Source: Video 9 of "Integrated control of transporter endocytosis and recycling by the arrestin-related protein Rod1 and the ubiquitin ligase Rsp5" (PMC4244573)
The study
The authors use microfluidics and live-cell imaging in budding yeast (Saccharomyces cerevisiae) to study how carbon source controls the trafficking of nutrient transporters such as the monocarboxylate transporter Jen1, and where in the cell the arrestin-related adaptor protein Rod1 acts.

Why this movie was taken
To follow Rod1 while the medium is switched repeatedly. Wild-type cells expressing Rod1-GFP were grown for 4 h in lactate medium, trapped in a microfluidics chamber, and taken through three cycles of glucose addition and removal (5-min pulses; lactate is the medium without glucose). Single panel, shown in greyscale; brightness is Rod1-GFP, imaged by spinning-disk confocal microscopy with a 100x objective. No second marker is described for this movie, so no organelle is labelled. The printed text gives the medium and a clock, read as min:s, from 00:00 to 29:30 over 60 frames (about 30 s apart); both the first and last frames read 'Lactate'. Exact switch times are not stated beyond the 5-min pulses. No scale bar is visible.

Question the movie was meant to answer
Does the distribution of Rod1-GFP within the cells depend on the medium, and does it behave the same way in each cycle?

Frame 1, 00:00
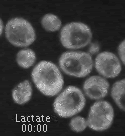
These budding yeast cells are living on lactate, which enters through the plasma-membrane transporter Jen1 and is respired. Rod1 is the adaptor that helps dispose of Jen1 when glucose, the preferred sugar, returns: like other arrestin-related proteins, it links transporters to the ubiquitin ligase Rsp5, and ubiquitylated Jen1 is sent to the vacuole for degradation. Earlier work indicates that without glucose the kinase Snf1 keeps Rod1 phosphorylated and bound by 14-3-3 proteins, whereas glucose leads to its dephosphorylation by the phosphatase PP1 and its ubiquitylation by Rsp5. Three short glucose pulses will now test whether this switch also changes where Rod1 sits, and whether it resets each time.

In lactate, Rod1-GFP is mostly spread through the cytosol. It fills the cytoplasm around large dim compartments, most likely vacuoles, which exclude it; a paler rounded area in one cell may be the nucleus. Rod1 shows no continuous enrichment along the plasma membrane, where Jen1 would be expected. The cytosol is grainy, with a few brighter specks, but these are hard to separate from image noise and do not form the clear, repeated puncta expected of an organelle-bound pool. Rod1 therefore probably starts as a largely soluble, uncommitted pool.

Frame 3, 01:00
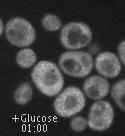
Glucose has been on for about half a minute to a minute, yet Rod1 has not visibly relocated: it remains spread through the cytosol, excluded from the vacuoles, with neither a plasma-membrane rim nor distinct puncta. The few brighter specks seen in lactate have not persisted in place or multiplied, which supports reading them as noise rather than a stable organelle-bound pool. The dimming of the smallest cells probably reflects a slight focus shift, not loss of Rod1, since their larger neighbours stay bright.

The signalling may nevertheless have begun. Glucose must first reach the cells, be taken up and phosphorylated; only then would Snf1 activity fall and PP1 gain the upper hand, releasing Rod1 from 14-3-3 proteins. None of these steps is reported by Rod1-GFP position, so the unchanged pattern fits either a lag before recruitment or activation of Rod1 while it is still soluble.

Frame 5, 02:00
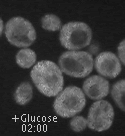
Rod1 is still mainly soluble about a minute and a half into glucose: it fills the cytosol, with no plasma-membrane rim and no lasting set of puncta across the cells. At 01:30, two neighbouring large cells briefly showed compact Rod1-GFP foci brighter than the earlier graininess, but by 02:00 these had gone and only diffuse brighter patches remained in one of the cells. These foci could be Rod1 briefly touching a mobile compartment, such as a Golgi or endosomal membrane that then left the thin confocal section. With only two cells and one time point, they do not yet establish recruitment.

The dim vacuolar profiles changed too: a lobed one became a single rounded profile in one cell. Vacuoles may be fusing or simply turning within the focal plane; Rod1 remains excluded either way. The cytosolic signal has fallen by about a fifth since lactate, too much to call slight, yet no foci have taken up the missing signal. Bleaching of freshly exposed GFP, with some focus drift, is likelier than such rapid degradation of Rod1.

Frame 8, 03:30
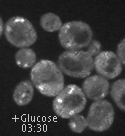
Glucose is now drawing a small part of the Rod1 pool out of the cytosol and onto discrete structures, about two to three minutes after the switch. Bright Rod1-GFP foci appear in a few cells at 02:30, and by 03:30 they are in most cells, often several per cell. The brief foci at 01:30 may have been the first signs, but they were little brighter than lactate grain. Most Rod1 remains soluble: foci hold only about 3% of a cell's signal, and no continuous plasma-membrane rim forms.

The foci change position every 30 s. One cell with several at 02:30 has almost none by 03:00, so they either leave the thin optical section or release Rod1 quickly. No marker labels them here, but in the same study's two-colour movie Rod1 foci come to overlap the trans-Golgi marker Sec7 after glucose, which makes that compartment the likeliest site. Dephosphorylation and loss of 14-3-3 binding probably free Rod1 to bind there, where it could direct ubiquitylation of internalised Jen1 and its sorting to the vacuole.

The cells' outlines widen as well, by about 7% in area since 02:00. They may be swelling as glucose returns (glucose-starved yeast lose about 15% of their volume, PMC4811765), or the focal plane may have moved.

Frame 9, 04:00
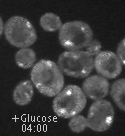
Rod1 stays recruited while glucose remains on: most cells still carry bright Rod1-GFP foci above a substantial soluble pool, so the response now looks sustained across the population even though individual foci do not hold still. The large cell at the lower right, nearly without foci at 03:30, now has a very bright one, while the small cell touching it has lost its own. With a thin section every 30 s, this turnover could be organelles moving through the focal plane or Rod1 binding and releasing.

In one large cell, an elongated structure is replaced by a compact spot set inward, between the cell edge and the vacuole. Such internal foci fit scattered trans-Golgi membranes, the site suggested by the Sec7 movie, better than cortical sites or protein clusters. Rod1 there would probably meet Jen1 after its internalisation, but Jen1 is not visible here.

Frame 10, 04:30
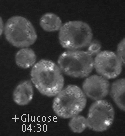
Rod1 remains recruited about four minutes into glucose, with no sign yet that the response is fading. Most cells keep foci above a soluble pool, and the small cell that had lost its focus has one again. Not every focus is fleeting, which qualifies my earlier remark that they do not hold still: the brightest focus in the lower-right cell and the one in the uppermost large cell persist in nearly the same places. Rod1 may stay on some compartments, or exchange on them while the compartment itself stays put.

In the large central cell, Rod1 now gathers in clusters on opposite sides of the vacuole, several set well inside the cortex, again favouring Golgi or endosomal membranes. A small neighbouring cell or bud shows Rod1 around a dim centre, probably cytosol and foci crowded around a small vacuole. One mid-sized cell stays almost diffuse, so recruitment is uneven, or its foci lie outside this section.

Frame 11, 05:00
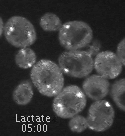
Rod1 remains recruited although the medium has just returned to lactate, so removing glucose does not release it at once. At most 30 s have passed since the label changed, and the chamber must clear before the cells use up their internal glucose. Only then would Snf1 probably regain control, rephosphorylate Rod1 and restore 14-3-3 binding; none of this is visible here.

Most cells still carry Rod1-GFP foci, and several have fewer, more compact and brighter ones: in two adjoining large cells, broad clusters give way to a pair of strong spots each. Rod1-bearing membranes may be gathering together, or different compartments may be crossing the section. The leftmost large cell keeps foci on both sides of its vacuole, now brighter, and the small cell directly beneath it also has two bright ones. Only the small lower-left cell has lost most of its own, too isolated a loss to call release. The two foci I called persistent have faded or gone, with bright ones now elsewhere in those cells, so their stability was brief.

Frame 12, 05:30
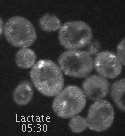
Rod1 may be starting to let go of its compartments, but 30 to 60 s after the return to lactate the population is still mixed. The leftmost large cell and the small cell beneath it have traded their bright foci for fine grain, and the lower-right cell and its small neighbour are now almost wholly diffuse. Rod1 is meanwhile still concentrated elsewhere: the large central cell has lost its two spots beside the vacuole but shows a bright pair near the opposite pole, and the mid-sized cell to the right has gained compact foci. The small lower-left cell has also regained one, so its earlier loss was not lasting release.

Losses in several cells at once would fit early rephosphorylation of Rod1 by Snf1, with some cells exhausting their glucose signal sooner. However, foci also came and went during glucose, so compartments leaving the thin section could explain this equally well. Release needs cells to stay diffuse over the next frames.

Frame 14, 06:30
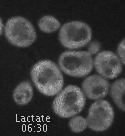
Rod1 has now left its compartments and returned to the cytosol across the population, within about one and a half to two minutes of the switch back to lactate. Most cells had already lost their bright foci by 06:00; the large central cell kept a fading pair near its pole until then, and by 06:30 only coarse grain and a few broad patches remain. Such a shared loss, lasting two frames in most cells, is hard to explain by foci drifting out of the section, so the early losses at 05:30 probably were the start of release.

The cytosol has also brightened by about 14% since 05:00, around sharply excluded vacuoles, while the total signal per cell section has barely changed. That argues against Rod1 being degraded. However, the foci held only about 3% of the signal, so released Rod1 explains only part of the rise; the cells' outlines have narrowed by about 4%, and shrinkage or a focus shift probably adds to it. Snf1 has probably regained control and rephosphorylated Rod1, restoring 14-3-3 binding. The compartments themselves may persist without Rod1; no marker shows them. The small cell beneath the leftmost one has gone, probably carried off by flow.

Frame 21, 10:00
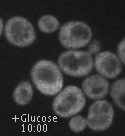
Rod1 has stayed in the cytosol for the rest of the lactate phase, so the release seen by 06:30 was real and lasting, and the cells have reset. From 06:30 to 09:30 the population keeps a grainy soluble pool around the vacuoles; occasional fine specks, as at 09:00, do not last or build into the bright, multiple foci of the first pulse. Snf1 has probably kept Rod1 phosphorylated and bound by 14-3-3 proteins, ready to be activated again. Rod1 was evidently not consumed in the first response, although new synthesis could contribute.

Glucose has just returned at 10:00, and Rod1 is still essentially soluble. The tiny specks in a few cells match those in lactate, so recruitment has not clearly begun; the first pulse needed one to three minutes.

In the large lower-central cell, a single broad vacuolar profile becomes two dim lobes by 09:00. The vacuole may have reshaped or turned in the section; because this precedes glucose, it is not a response to it.

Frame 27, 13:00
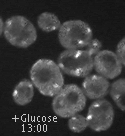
Rod1 has answered the second glucose pulse as it did the first, leaving the cytosol in part for discrete structures, with foci building one and a half to two minutes into glucose. It is still soluble at 10:30. Small foci show in one mid-sized cell at 11:00 and in several of the smallest cells by 11:30, then brighten and spread through most of the population from 12:00 to 12:30. Having already been switched on once did not delay or weaken recruitment, which began perhaps half a minute sooner and at 12:30 reached more cells than in the first pulse. This fits a full reset, probably by renewed Snf1 phosphorylation and 14-3-3 binding, now undone again by PP1.

The elongated central cell carries strong Rod1 clusters on opposite sides of its vacuole. The soluble signal has dimmed by about 5% since 10:00, but this need not mean transfer to the foci: the cells' outlines have again widened, by about 8% in area, so swelling could dilute the cytosol, unless the focus moved. Foci still come and go: the lower-central cell, bright at 12:00 and 12:30, is now mostly diffuse. Mobile trans-Golgi membranes remain the likeliest sites, though no marker identifies them here.

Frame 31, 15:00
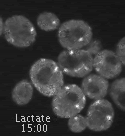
Rod1 stayed recruited through the rest of the second glucose pulse and has not been released in the first 30 s or less after the return to lactate, repeating the delay seen at 05:00. Foci remain in most cells at 15:00, presumably because Snf1 has not yet regained control and rephosphorylated Rod1.

Individual foci changed between nearly all frames while the population response held. The lower-central cell, mostly diffuse at 13:00, now has several, so it had not dropped out of the response. The small lower-left cell lost its foci by 14:30, still in glucose, so that loss cannot be credited to lactate.

In the elongated central cell, Rod1 now outlines a thin, bent line between the vacuole and the cell edge, where bright clumps sat earlier. This could be a tubular or flattened membrane, or several small compartments in a row. It fits trans-Golgi or endosomal membranes better than compact protein clusters, but without a marker it remains a guess.

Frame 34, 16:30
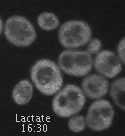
Rod1 has let go of its compartments again, this time faster and more uniformly than after the first pulse. Nearly all the bright foci of 15:00, including the bent line in the elongated central cell, are gone by 15:30, at most a minute after glucose was withdrawn; only a few weak specks remain, and most cells stay diffuse through 16:30. After the first pulse, the population was still mixed at the equivalent time. Snf1 probably rephosphorylates Rod1 quickly and restores 14-3-3 binding, with no need to destroy the protein. The quicker release might mean faster Snf1 recovery, but recruitment also began perhaps half a minute sooner in this cycle, so quicker medium exchange is at least as likely.

The cytosol brightens by about 11% from 15:00 to 16:30, mainly after the foci disappear, and even the small lower-left cell, already without foci at 15:00, brightens. The foci held only about 3% of the signal, so released Rod1 cannot account for all of the rise. The cells' outlines narrow again, by about 3%, so shrinkage or a focus shift probably contributes; a shift may also explain the second vacuolar lobe appearing in the lower-central cell.

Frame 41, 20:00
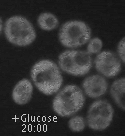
Rod1 has stayed in the cytosol for the whole second lactate phase, so the rapid release at 15:30 was lasting and the cells have reset again. Fine specks, as in several cells at 18:00, neither persist nor build into the large foci seen in glucose. Snf1 probably keeps Rod1 phosphorylated and bound by 14-3-3 proteins. Glucose has just returned at 20:00, and Rod1 is still soluble, as it was at the start of the second pulse. Its slight dimming probably reflects focus or bleaching, since no foci have appeared to take up the missing signal.

The vacuoles, which still exclude Rod1, keep changing outline. In the lower-central cell, two lobes give way to one broad profile by 17:30, then brighter cytoplasm indents it at 19:30; in the elongated central cell, two lobes merge and reappear. Such reversals before glucose arrives suggest mobile vacuoles crossing the thin section, although fusion and fission remain possible.

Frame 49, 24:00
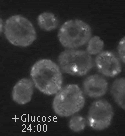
Rod1 has left the cytosol in part for discrete structures a third time, so two earlier responses have not visibly exhausted or desensitised the switch. It is still soluble at 20:30, but strong foci stand out in a few cells by 21:30 and in most by 22:00, though the number of cells showing them then varies from frame to frame. The lag, about one and a half to two minutes, is much as in the second pulse and perhaps slightly shorter than in the first, which fits PP1 repeatedly reversing Snf1-dependent phosphorylation on a reusable Rod1 pool.

In the elongated central cell, a broad, grainy Rod1 patch gives way to separate foci and then one intense clump, perhaps as Rod1-bearing membranes cluster or cross the section. The lower-central cell shows a focus near its lower pole at 22:00 and 22:30, none there at 23:00, and one again at 23:30, so this is turnover rather than one lasting site; an inward focus stays visible from 23:30 to 24:00. The upper-left cell has lost most foci by 24:00, still in glucose. The cytosol dims by about 9% since 20:00, but the cells' outlines widen by about 6%, so swelling, focus and bleaching could explain more of this than transfer to foci holding only about 3% of the signal.

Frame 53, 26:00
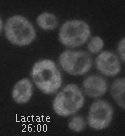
Rod1 has let go of its compartments a third time, so its release, like its recruitment, follows the medium in every cycle. At 25:00, within 30 s of the label change, Rod1 is still recruited: the upper-left cell shows a bright focus again, so its loss at 24:00 was local turnover, and a nearly diffuse mid-sized cell gains two. By 25:30 most cells are diffuse. The large cell beside the small lower-left one lags, keeping a cortical focus and a broad patch that fade by 26:00.

Most cells therefore release Rod1 within about a minute, close to the second cycle and faster than the first, while the straggler suggests that cells differ in how soon Snf1 regains control and rephosphorylates Rod1. Exchange timing could also contribute.

The cytosol brightens by about 8% as the foci go while the total signal per section falls only slightly, so Rod1 probably returns intact to the soluble pool. The cells' outlines narrow by about 5% over the same minute, so shrinkage or a focus shift probably accounts for much of the brightening.

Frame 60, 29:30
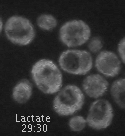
Rod1 has stayed in the cytosol to the end of the third lactate phase, so the release at 25:30 to 26:00 was lasting. The lower-central cell gathers a broad bright patch beside its vacuole at 26:30 to 27:00, but this disperses by 28:00 and is probably crowded cytoplasm rather than renewed recruitment; the grain at 28:30 and 29:00 forms no lasting foci.

In the elongated central cell, Rod1 now surrounds one dark compartment and a paler one. The paler one could be the nucleus or an out-of-focus vacuole, so some profiles I called vacuolar lobes there may have been nuclear. The sharper cell edges reflect cytoplasm squeezed around these compartments as the focus shifts, not a plasma-membrane pool.

Across three cycles, Rod1 moved onto discrete structures within a few minutes of glucose and left within one to two minutes of its removal. Reversible Snf1–PP1 control of a reusable pool would explain this, but neither phosphorylation, organelle identity nor Jen1 sorting was seen here.

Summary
Rod1, an arrestin-related adaptor for the ubiquitin ligase Rsp5, helps send Jen1 to the vacuole when glucose returns. In lactate, Rod1 was mostly soluble, filling the cytosol around vacuoles that exclude it (00:00). After each glucose addition it stayed soluble for one to two minutes, then a small part of the pool, about 3 to 5% of the signal, gathered on bright foci. These spread to most cells within about two to three and a half minutes (by 03:30, 12:30 and 22:00). Individual foci kept changing, but the population response held through each pulse and for the first moments after withdrawal (05:00, 15:00, 25:00). Rod1 then returned to the cytosol, by about 06:00–06:30, 15:30 and 25:30–26:00, and stayed there until the next pulse or the end.

Earlier work suggests the mechanism: PP1 dephosphorylates Rod1 in glucose, and Snf1 restores phosphorylation and 14-3-3 binding without it (PMC8050425). The foci are probably trans-Golgi membranes, since Rod1 foci come to overlap the marker Sec7 in the same study's two-colour movie. Rod1 could sort internalised Jen1 there, but neither phosphorylation, organelle identity nor Jen1 is visible here.

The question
Yes: Rod1's distribution depends on the medium, and it changes in the same direction in all three cycles. The movie answers this clearly for these cells. Rod1 is diffuse in lactate at 00:00, 16:30 and 29:30 and when glucose has only just returned at 10:00 and 20:00, concentrated in foci in glucose at 04:00, 13:00 and 23:30, and diffuse again by 06:30, 16:30 and 26:00. The cycles are alike but not identical: the first release was slower and less uniform, and the first recruitment perhaps half a minute later. The movie only partly addresses exact kinetics, given 30-s sampling, one thin section, few cells and unmeasured medium exchange. It does not show where the foci sit or what drives the change; a change of medium without glucose would test whether the switching itself contributes.

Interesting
1. Rod1 took longer to gather than to leave: foci needed one and a half to three minutes, whereas most cells lost them within about a minute in cycles two and three. Dephosphorylation may be slower than Snf1's reversal, or binding may need a second step such as ubiquitylation. The first cycle was slower to release and perhaps to recruit, which suggests slower medium exchange rather than a memory in Snf1. I am moderately sure of the asymmetry. A dye reporting medium exchange, with phosphorylation time courses and ubiquitylation-defective Rod1, would test it.

2. Foci came and went between frames while the population stayed recruited, although a few kept nearly the same place for 30 s or more. Rod1 may exchange on membranes, or the membranes may mature or leave the section. The turnover is clear, its cause uncertain. Fast volumetric imaging with Golgi and endosome markers, plus photobleaching, would separate these.

3. The cells' outlines widened by roughly 5 to 10% in area in each glucose pulse and narrowed after it, while the cytosol dimmed and brightened in the opposite sense. The total signal per section changed little across each withdrawal, so the cells may swell and shrink with glucose; starved yeast are known to lose about 15% of their volume (PMC4811765). I have moderate confidence in the change and low confidence in its cause, since a focus shift at each switch could contribute. Volumetric imaging with an inert cytosolic marker and an osmotically matched switch would test it.

